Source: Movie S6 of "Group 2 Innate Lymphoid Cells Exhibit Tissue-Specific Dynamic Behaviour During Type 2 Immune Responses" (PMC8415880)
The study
The authors use intravital microscopy in anaesthetised CD2-GFP/IL-13-tdTomato double reporter mice to film group 2 innate lymphoid cells (ILC2s) and T cells in lymphoid organs and small bowel, with and without a type 2 stimulus (helminth infection or egg injection).

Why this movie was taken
It gives examples of ILC2s and T cells in the small bowel mucosa 5 days after infection with the helminth Nippostrongylus brasiliensis (label "Nippo 5 dpi"). Green is CD2-GFP (T cells); red is IL-13-tdTomato. Red without green marks ILC2s; a cell with both would be a Th2 cell. Blue is labelled collagen (second harmonic signal). Depth is 26 µm; z-stacks were taken every 40 s or less. The scale bar reads 50 µm in the first frame and 30 µm in the last, which is a closer, boxed 3D view. The printed clock reads 0 in the first frame and 40 min in the last; the file holds more than one example, so the clock may restart between clips.

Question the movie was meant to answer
How do ILC2s and T cells behave relative to each other in the infected small bowel mucosa, do they make contact, and if so for how long?

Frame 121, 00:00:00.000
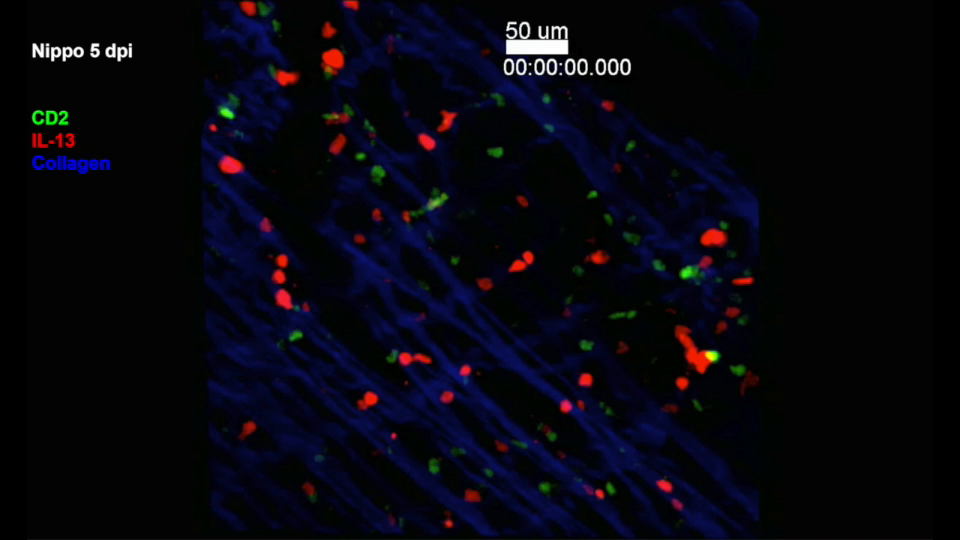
The small bowel mucosa here is mounting an early type 2 response, with many IL-13-expressing ILC2s already sharing the collagen-supported tissue with T cells. In other work, worm-exposed epithelial tuft cells release IL-25, which activates ILC2s without any need for antigen. Their IL-13 then drives goblet and tuft cell expansion, mucus secretion and muscle contraction, which together help expel the worm. T cells respond through antigen recognition and can supply IL-2 to ILC2s, while ILC2s can return signals through MHC class II and OX40L. The movie asks whether the two populations touch in living tissue, and for how long.

At five days, when larvae have usually reached the gut, most tdTomato-positive cells lack CD2-GFP, identifying them as ILC2s, and Th2 cells look rare. ILC2s sit singly, in pairs and in small groups, along collagen bundles and in the gaps between them. Most are compact, though a few are elongated or irregular, perhaps because they are crawling or closely packed. T cells are interspersed, often within a cell or two of an ILC2. At one large ILC2 cluster, a CD2-bright cell overlaps the IL-13 signal: a contact, a double-positive Th2 cell, or cells stacked in depth. A single frame cannot reveal motility or contact duration.

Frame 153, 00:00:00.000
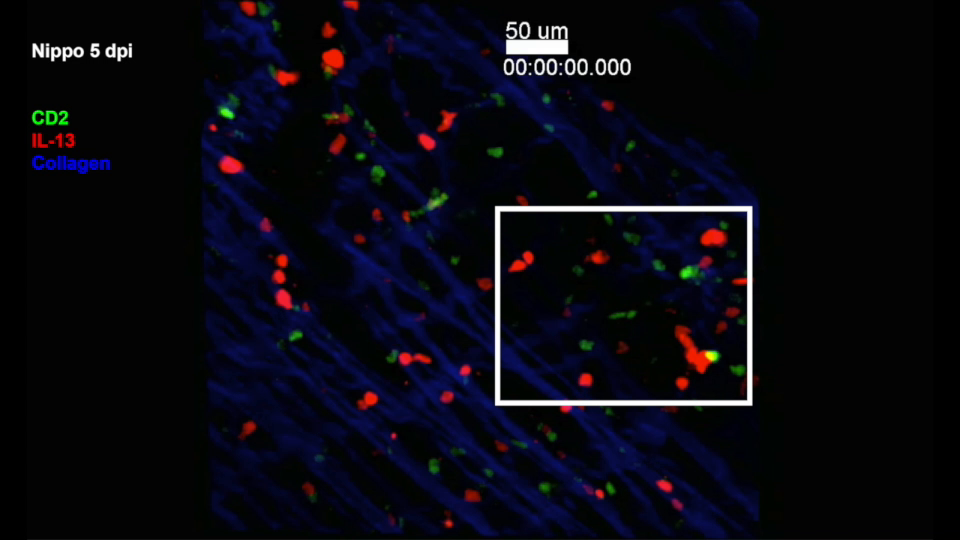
No biological time has passed: the clock still reads zero and every ILC2 and T cell holds its place, so nothing can yet be said about movement or contact duration. The authors have boxed a neighbourhood with relatively sparse collagen, where ILC2s and T cells lie close enough to interact.

The main candidate is the CD2-bright cell at the ILC2 cluster. The cluster spans roughly 40 µm, several lymphocyte diameters, so it is probably several ILC2s pressed together. The two reporters overlap on the side of the CD2-bright cell facing the ILC2s, while its far edge carries CD2-GFP alone. A Th2 cell making both reporters should show them through most of its cytoplasm, so this favours a T cell touching or partly overlying an ILC2, though it does not exclude a Th2 cell. If it is a true contact, it should persist as the cells move and when viewed in depth.

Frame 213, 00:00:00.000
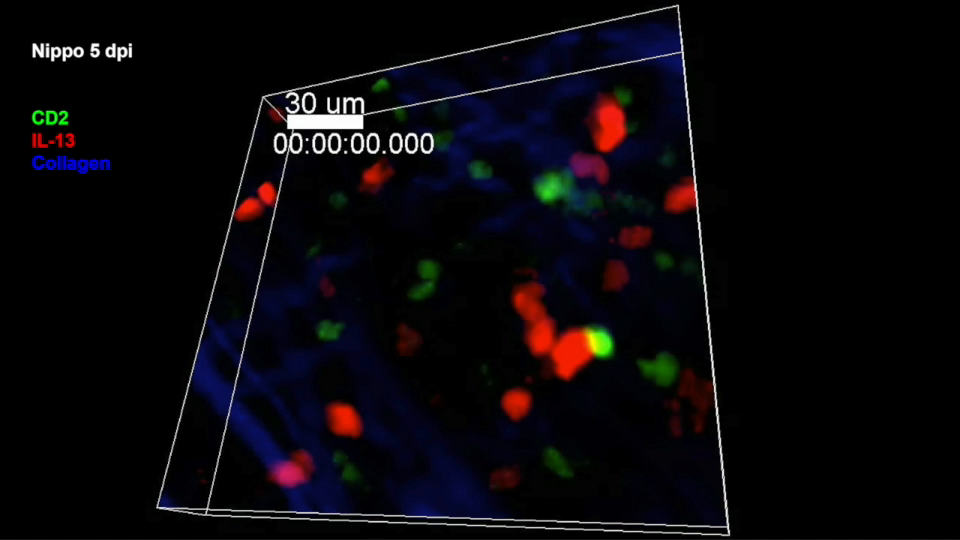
No biological time has passed, since the clock still reads zero, but the same neighbourhood is now seen obliquely in depth, which tests whether the T cell really touches the ILC2 cluster. The result favours two adjoining cells: the CD2-bright cell stays against the end ILC2, yet the reporter overlap shrinks to a narrow band along their shared border, leaving most of the T cell with CD2-GFP alone. A Th2 cell making both proteins should look mixed from any angle, so part of the earlier overlap was probably projection. Limited axial resolution means that true membrane contact is still unproven.

The ILC2 cluster now separates into roughly three bodies in a chain, supporting the earlier guess of several cells pressed together. Only the end cell adjoins the bright T cell; a second T cell nearby remains separate. If the pair is exchanging signals, this border should persist once time advances.

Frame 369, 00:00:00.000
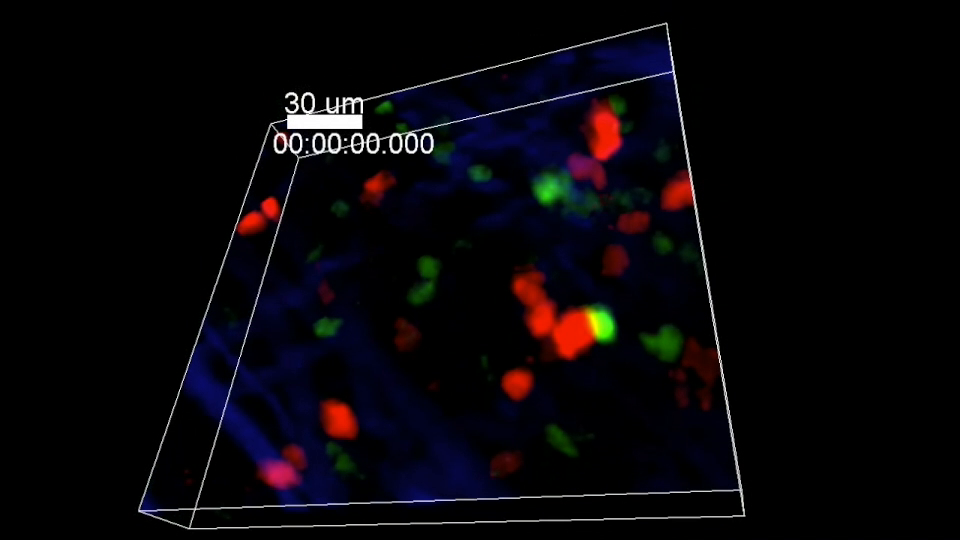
No biological time has passed, so contact duration is still unknown, but the neighbourhood now offers two candidate ILC2-T cell meetings, both picked out by the authors. At the ILC2 chain, further tilting keeps the bright T cell flush against the end ILC2. The two reporters still overlap only in a thin strip along the border, and most of the T cell carries CD2-GFP alone, which strengthens the reading of two apposed cells over one Th2 cell.

The second pair lies among collagen fibres, where a rounded T cell sits beside a dimmer, curved ILC2. The ILC2's tint probably comes from collagen signal overlying it, not from CD2. Their border is blurred and looks less tight than the first, so they may be touching lightly or only be neighbours. ILC2s and T cells could meet by chance in such crowded tissue; a pair that stays together as time runs would better suggest adhesion and signalling.

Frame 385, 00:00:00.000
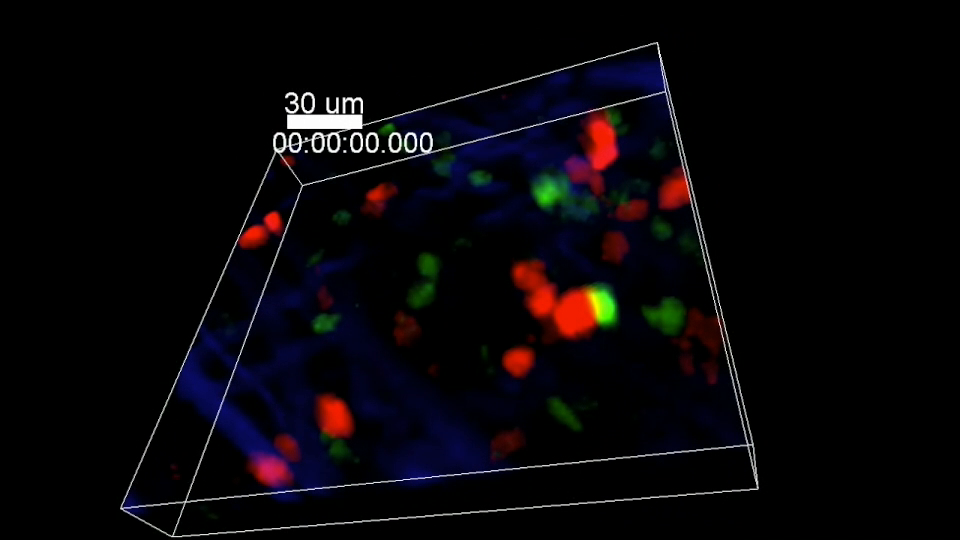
The ILC2s and T cells have not moved or changed shape, because the clock is still at zero and only the viewing angle has shifted, so contact duration remains unknown. The bright T cell still lies broadly against the end ILC2 of the chain, with reporter overlap confined to their border. This again favours two apposed cells, and the T cell's flattened, cap-like outline could reflect adhesion, though optical blur along depth could also shape it.

Elsewhere, a dim T cell that was just separate from an ILC2 near the thick collagen bundle now appears to touch it, without either cell having moved. That apparent meeting is probably projection, showing why proximity from one angle is weak evidence. The collagen-associated pair remains ambiguous, since its border is still indistinct. The T cell neighbouring the ILC2 chain tapers toward the bright T cell, perhaps a sign of migratory polarity, but only its movement over time could confirm that.

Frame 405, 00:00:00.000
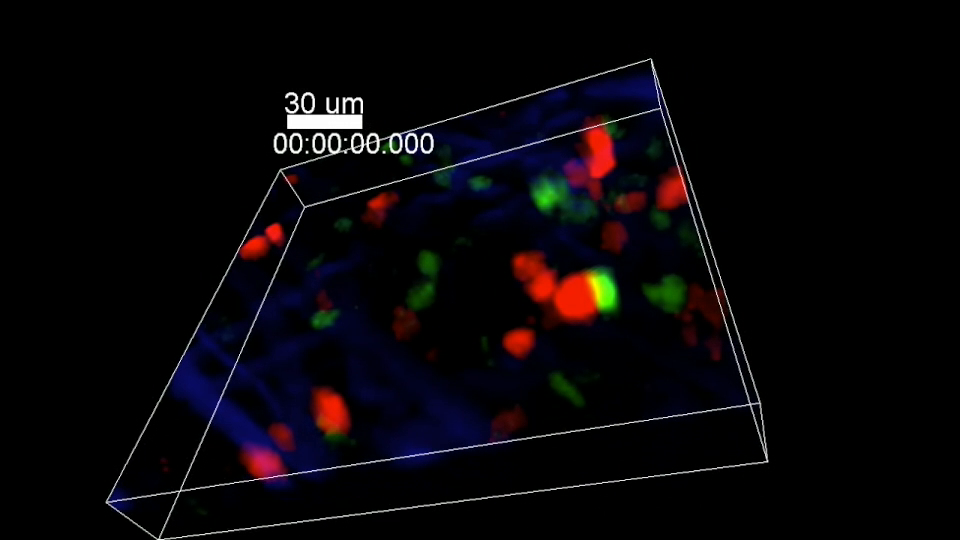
The tissue is still held at one instant, with the clock at zero, so the ILC2s and T cells have not behaved differently and contact duration remains unknown. The further tilt does add to the spatial case for the main pair. Cells lying at clearly different depths should slide past each other as the view tilts, but the bright T cell stays level with the end ILC2 and the reporters keep the same narrow overlap. The two cells therefore probably sit at similar depth, side by side, as a genuine contact would require, although blur could still hide a small gap.

The dim T cell near the thick collagen bundle is now partly covered by its neighbouring ILC2. Because the tilt also compresses the spacing within the ILC2 chain, this growing overlap is no evidence of a contact forming. The tapered T cell remains separate from the bright one.

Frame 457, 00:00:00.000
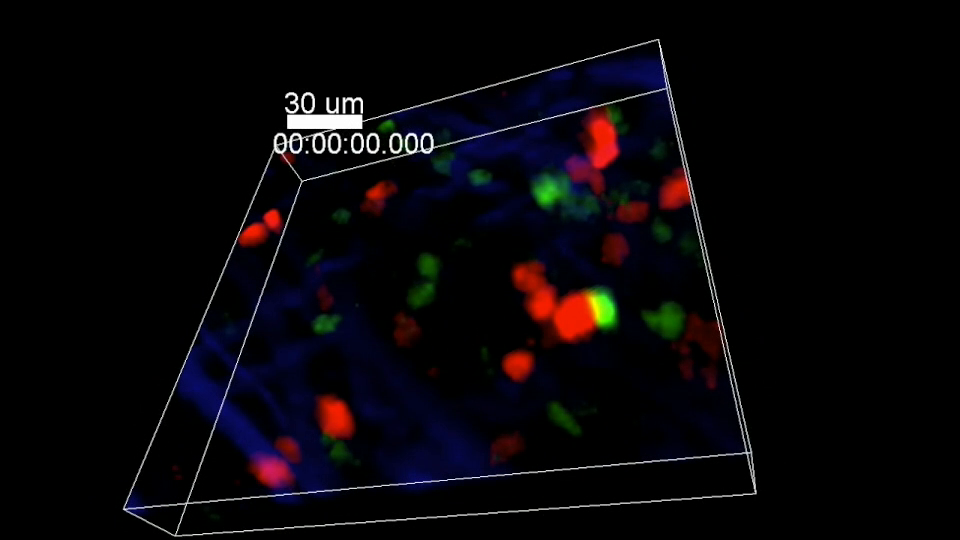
No biological time has passed, so the ILC2s and T cells have not moved and contact duration is still unknown, but tilting the view back gives a useful control. The dim T cell near the thick collagen bundle re-emerges beside its ILC2 with most of its body clear, confirming that its growing overlap came from projection. The bright T cell behaves differently: it stays flush with the end ILC2 of the chain, with reporter overlap still confined to the border, as expected for two apposed cells at similar depth.

The end ILC2 signal spans roughly 15 to 18 µm, wider than a typical resting lymphocyte. It may be an enlarged, activated ILC2, consistent with its strong IL-13 reporter, or two unresolved cells; bright-signal blur could also widen it. The T cell on its far side remains separate from the bright one. Only advancing time can now distinguish sustained adhesion from a chance meeting.

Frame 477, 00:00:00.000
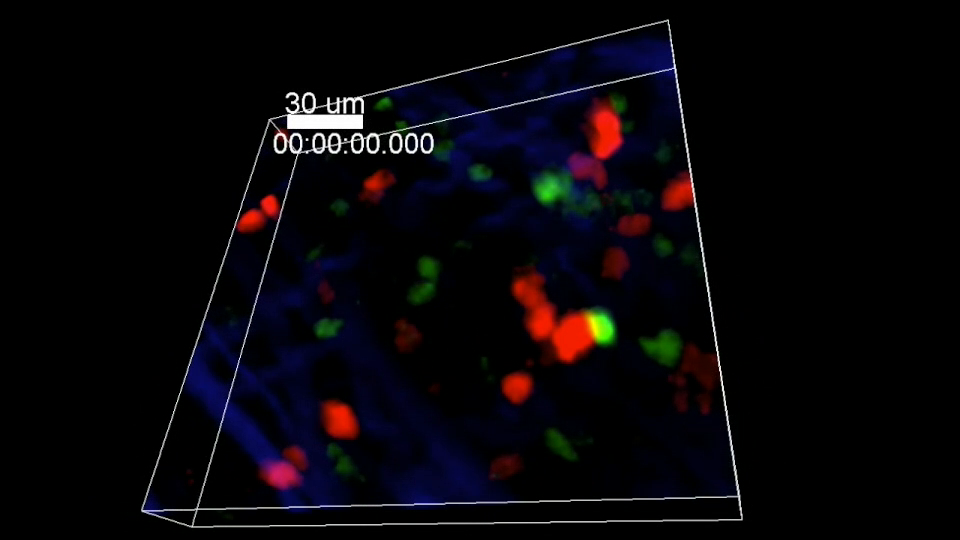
The ILC2s and T cells are still caught at one instant, with the clock at zero, so contact duration remains unknown. As the view tilts further toward face-on, foreshortening eases and the main group passes a stricter test. The three ILC2 bodies spread a little yet stay joined in a chain, and the bright T cell still caps the end ILC2, with reporter overlap confined to their border. A side-by-side contact would look like this, though blur could still hide a small gap.

The dim T cell near the thick collagen bundle now shows a slight gap from its ILC2, so that pair is probably only neighbours. The T cell beyond the bright one keeps its taper across angles, making it more likely to be the cell's own shape, perhaps migratory polarity. A dim IL-13 signal lies close behind it, possibly ILC2s that are deeper or express the reporter weakly, but contact there is unresolved.

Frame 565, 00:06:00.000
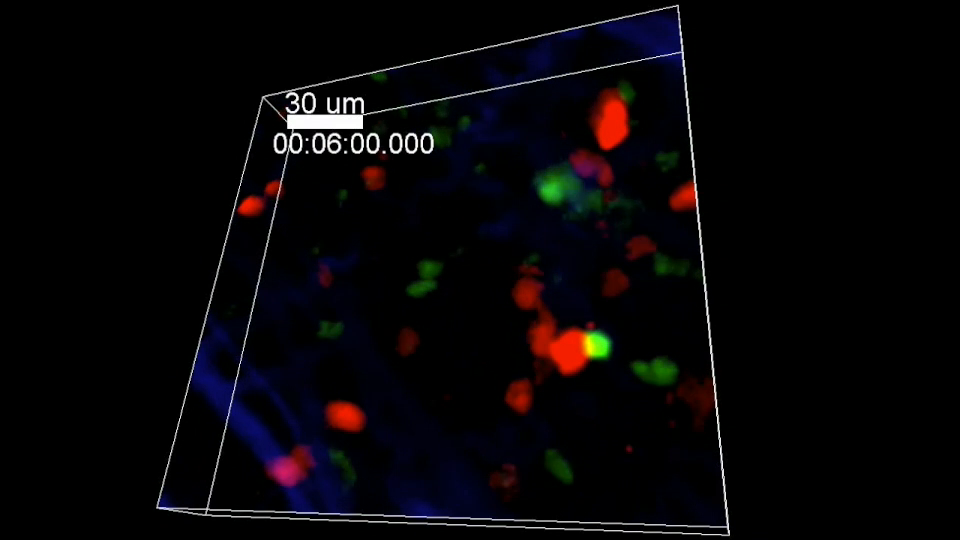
Time now advances, and the main ILC2-T cell pair passes its first test of persistence: the bright T cell stays against the end ILC2 for all six minutes. The view is steady while the clock runs, so this is behaviour rather than rotation. Both cells remain active, since the ILC2 broadens toward the T cell by about four minutes and then becomes more compact, yet their border never opens and reporter overlap stays confined to it. That suggests adhesion, perhaps with signal exchange, although most neighbours also shift by less than a cell diameter, so low motility alone could keep them together.

The ILC2 chain loosens, as its outermost body becomes more distinct and the middle one narrows and dims, perhaps partly through focus drift. The neighbouring T cell loses its taper and stretches into an oval without approaching the pair, so the taper was a transient shape, not stable polarity. The collagen-associated pair also remains close, but its contact is still unresolved.

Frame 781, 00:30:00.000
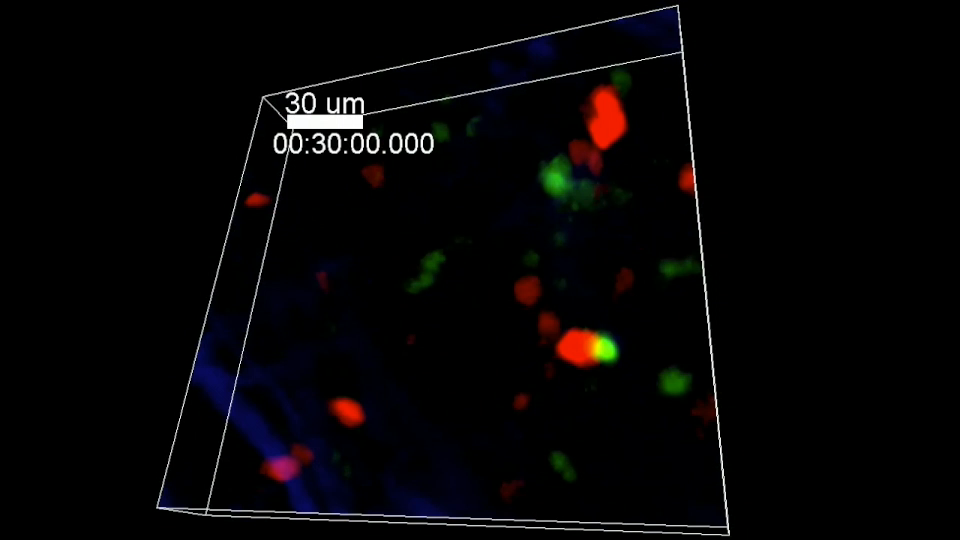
The ILC2 and bright T cell hold their contact for the full 30 minutes so far, long enough for sustained signalling rather than a brush-past. The ILC2 is not inert: by 10 to 14 minutes it pushes a blunt process away from the T cell, then withdraws it by about 22 minutes. The T cell alternates between elongated and cap-like shapes. Through this remodelling their border never opens, which hints at adhesion. Between about 15 and 18 minutes the pair shifts roughly 4 µm, but the neighbouring T cell shifts the same way at the same moment while cells at the thick collagen bundle stay put. Local tissue movement probably carried them all, so moving together is not evidence that the pair is bound. The T cell's far side still carries CD2-GFP alone, arguing against a Th2 cell. MHC class II, OX40L or IL-2 signals could pass here, but none is measured.

The neighbouring T cell rounds up and ends about 5 µm farther from the pair without engaging. The middle ILC2 of the chain dims, recovers, then dims again from about 25 minutes as collagen and other cells dim together, so its dimming is probably a shift in depth. The collagen-associated pair remains close but unresolved.

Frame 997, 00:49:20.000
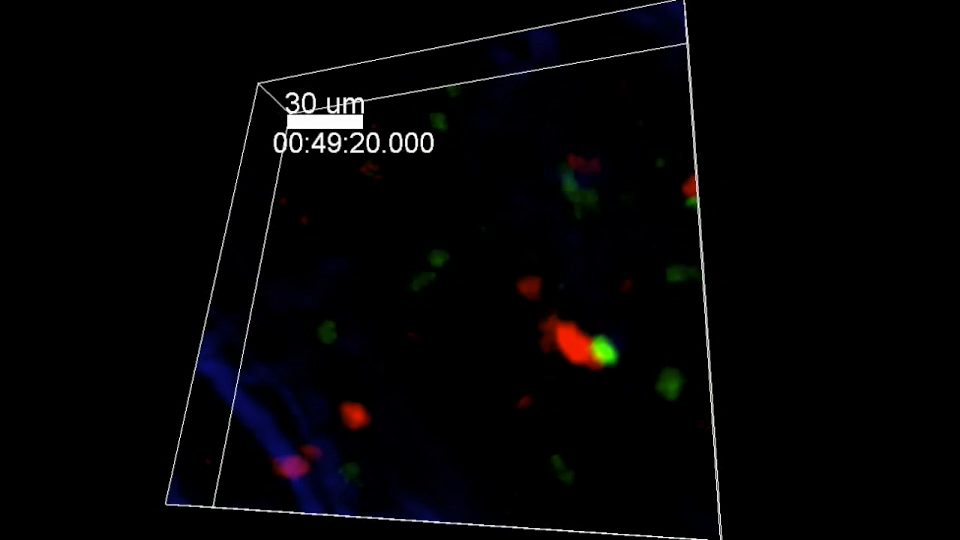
The ILC2 and bright T cell remain joined throughout all 49 minutes, extending the contact well beyond a chance encounter. After staying compact until about 42 minutes, the ILC2 elongates away from the T cell by 46 minutes and meets the dim neighbouring ILC2 of the chain. By 49 minutes those two ILC2 signals merge, while the bright ILC2 also spreads along one side of the T cell. The T cell stays rounded and keeps its place at the border, so the ILC2 probably reshapes its cytoskeleton while adhesion holds. Reporter overlap narrows, and most of the T cell carries CD2-GFP alone, again favouring two cells over a Th2 cell. The second T cell stays separate.

The large ILC2 elsewhere halves in area within one 40-second step after 38:00, holds that size, then vanishes in another single step by 42:40. The T cell of the collagen-associated pair stays beside its dim ILC2 until about 47 minutes, then loses most of its signal by 48:00. Such abrupt losses without fragments fit cells leaving the imaged depth, by crawling or tissue drift, better than death, and they leave the second pair's duration open. The main pair's persistence supports the potential for prolonged signalling, but does not show its direction or outcome.

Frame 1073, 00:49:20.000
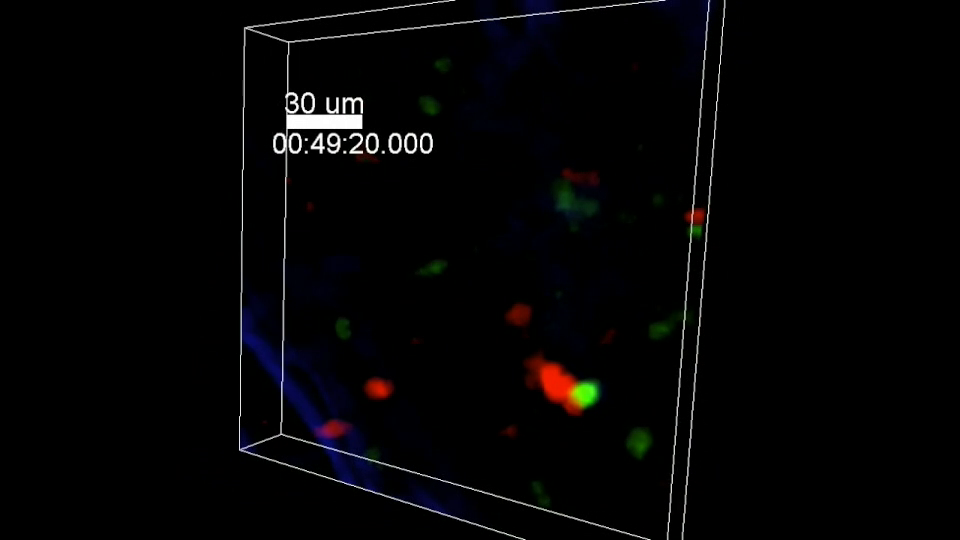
The ILC2s and T cells gain no biological time here, because the clock holds at 49 minutes while the volume turns, but the late contact now gets the same spatial test as the first one. The bright T cell stays flush with the ILC2 and the reporters overlap only at their border, so the pair still looks joined side by side after its long association, although blur could hide a small gap. The IL-13-positive lobe along the T cell's flank also persists, which supports real ILC2 spreading over an effect of viewing angle, though a dimmer second ILC2 there is possible. The dim neighbouring ILC2 remains joined at the other end.

Two dim T cells elsewhere seem to merge into one elongated body, which is projection. An ILC2 at the thick collagen bundle loses much of its mixed tint as the fibres slide off it, so that tint was mostly overlying collagen.

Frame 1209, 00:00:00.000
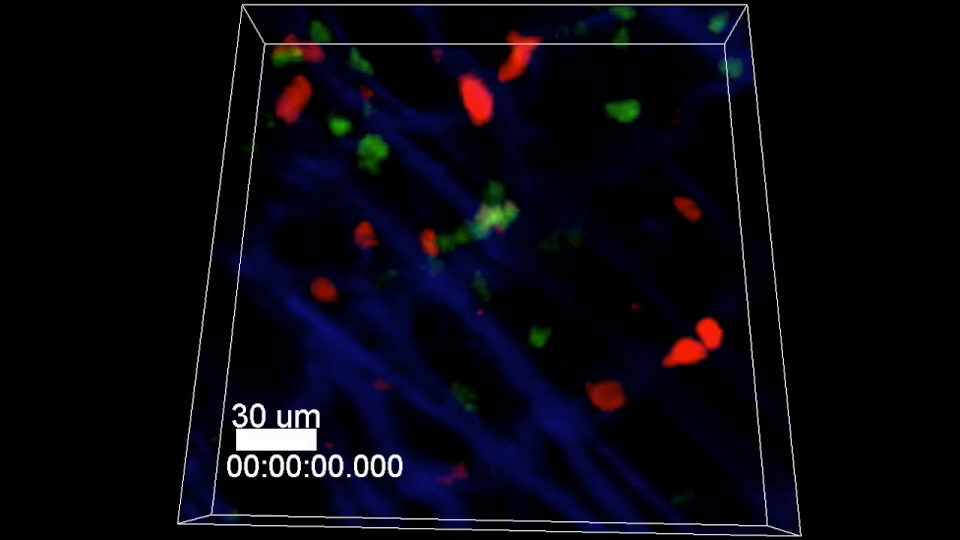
The clock has restarted at zero in another part of the same mucosa, so this second example samples the same starting population rather than a later response. Nothing here can yet be called movement or contact duration. Collagen bundles are denser in this neighbourhood, and most ILC2s and T cells sit apart, so close pairing with a T cell is not the rule for ILC2s.

The likely focus is a group of T cells along a collagen bundle, forming a strand of roughly 35 µm that is probably several cells. One end adjoins a small ILC2. At the other, CD2-GFP and IL-13 signals mix across much of a bright body instead of along a thin border, as in the first pair. That could mark a Th2 cell, but ILC2s and T cells stacked in depth, or broad autofluorescence, also fit. Nearby, another ILC2 overlaps T cell signal, while two bright ILC2s touch or nearly touch each other with no T cell beside them. Tilting and elapsed time should separate these possibilities.

